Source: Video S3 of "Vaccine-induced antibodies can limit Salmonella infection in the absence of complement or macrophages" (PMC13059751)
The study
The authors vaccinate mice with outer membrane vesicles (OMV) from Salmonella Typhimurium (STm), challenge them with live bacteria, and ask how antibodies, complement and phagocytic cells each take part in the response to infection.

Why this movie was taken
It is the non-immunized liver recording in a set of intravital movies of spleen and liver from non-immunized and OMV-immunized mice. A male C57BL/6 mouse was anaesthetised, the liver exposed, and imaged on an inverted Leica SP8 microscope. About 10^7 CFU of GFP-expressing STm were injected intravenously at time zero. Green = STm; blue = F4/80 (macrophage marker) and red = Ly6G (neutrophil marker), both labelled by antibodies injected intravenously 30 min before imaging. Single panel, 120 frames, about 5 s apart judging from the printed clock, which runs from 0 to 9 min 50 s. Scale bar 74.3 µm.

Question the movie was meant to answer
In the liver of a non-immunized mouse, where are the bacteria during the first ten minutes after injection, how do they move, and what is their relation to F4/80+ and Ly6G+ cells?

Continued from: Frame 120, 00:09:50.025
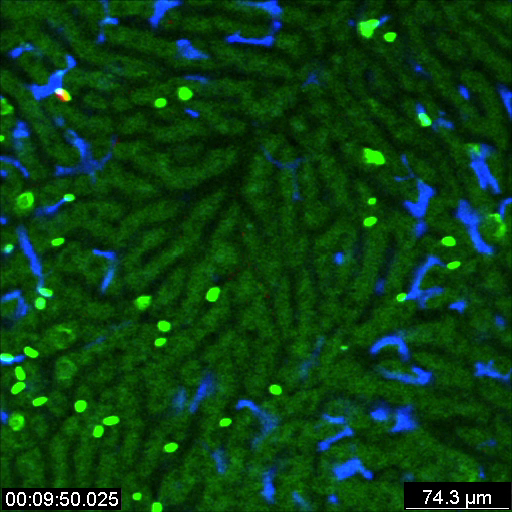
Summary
Liver sinusoids carry blood past Kupffer cells (F4/80+), which can bind bacteria from flow. The first half minute shows the baseline: dim, fixed spots are probably autofluorescence, and much brighter STm appear from about 0:40. The field holds about 40 GFP spots by 2:58, rises to the mid-50s around 6:40–7:40, then eases back to the mid-40s.

Most STm pass within one or two frames, some near the probable central vein. A minority arrest, and these build up: at 9:50 over half the visible spots lie at sites occupied for two minutes or more. Kupffer-cell contacts are often brief, but several last, including a tip contact from 2:38 to 9:50 and another from 4:32 on which F4/80 coverage grows. Several sites without visible F4/80 contact are also held for about seven minutes, so durable arrest is not confined to visible macrophages. One Ly6G+ neutrophil crawls slowly along its Kupffer cell and meets STm; others pass, and none gather.

Innate recognition, complement or natural antibody may support the binding, but none is labelled. For Gram-negative bacteria, Kupffer-cell capture is thought to depend largely on C3 (PMC13722319). Uptake and killing are not shown, and focus changes may mimic some losses.

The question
The movie answers this largely. From about 0:40, STm are scattered through the sinusoids, with some near the probable central vein. They pass through, arrest, wobble on weak attachments (5:57–6:31), or rarely creep at several µm per minute (6:56–9:00). About a quarter overlap F4/80+ cells, against about 16% expected by chance in this field. Contacts range from one frame to over seven minutes, and many STm have no visible macrophage contact, including at 9:50. Neutrophils are rare: one remains near STm and keeps one at its junction with the macrophage from about 7:56, while those passing at 0:10, 0:44, 1:14, 2:58–3:08, 4:32 and 5:32–5:37 neither stay nor visibly remove bacteria. In the companion OMV-immunized liver, fewer GFP spots are seen, but about 70% overlap F4/80 by the later minutes, at a similar chance level. Vaccination is therefore associated with a shift toward Kupffer cells, though each movie is one field. One plane sampled every 5 s cannot establish engulfment or the true residence of fast bacteria.

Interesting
1. STm hold for about seven minutes at several sites without visible F4/80, and one such STm creeps about 17 µm between 6:56 and 9:00, away from the probable central vein. Endothelium, narrow channels or hidden macrophage processes could retain the first; an unlabelled crawling cell, such as a monocyte, could carry the second. I am fairly sure of persistence and creep, but unsure of the mechanism or that each bacterium is the same. Z-stacks with endothelial, platelet and monocyte labels, plus Kupffer-cell depletion, would test this.

2. The resident neutrophil moves about 18 µm along its macrophage between 3:38 and 9:50, roughly 3 µm/min, overlapping F4/80 almost completely around 5:17–5:57 and then emerging at the other end, where STm lie. It may have crawled onto an arrested bacterium. Confidence in the crawl is moderate, because macrophage shape and focus also change; confidence in pursuit or uptake is low. Faster 3D tracking, with a pH-sensitive bacterial reporter for uptake, would help.

3. F4/80 progressively covers two long-held STm, from under a tenth of the spot area to nearly half on one Kupffer cell (4:32–9:50) and to about a third at the tip contact, while another long contact at the edge of the field loses coverage. Macrophage membrane spreading over bound bacteria is my favoured reading; slow focus drift is the alternative. Confidence is low to moderate. Z-stacks with a membrane label and an outside-only bacterial stain would decide.

4. Some GFP signals are broad, patchy or ring-like, and one site looks compact at 5:42, patchy at 6:31 and ring-like at 9:50. Defocused STm seem likeliest; bacteria inside an unlabelled phagocyte are possible. Confidence is low. Z-stacks with membrane and monocyte labels could distinguish them.

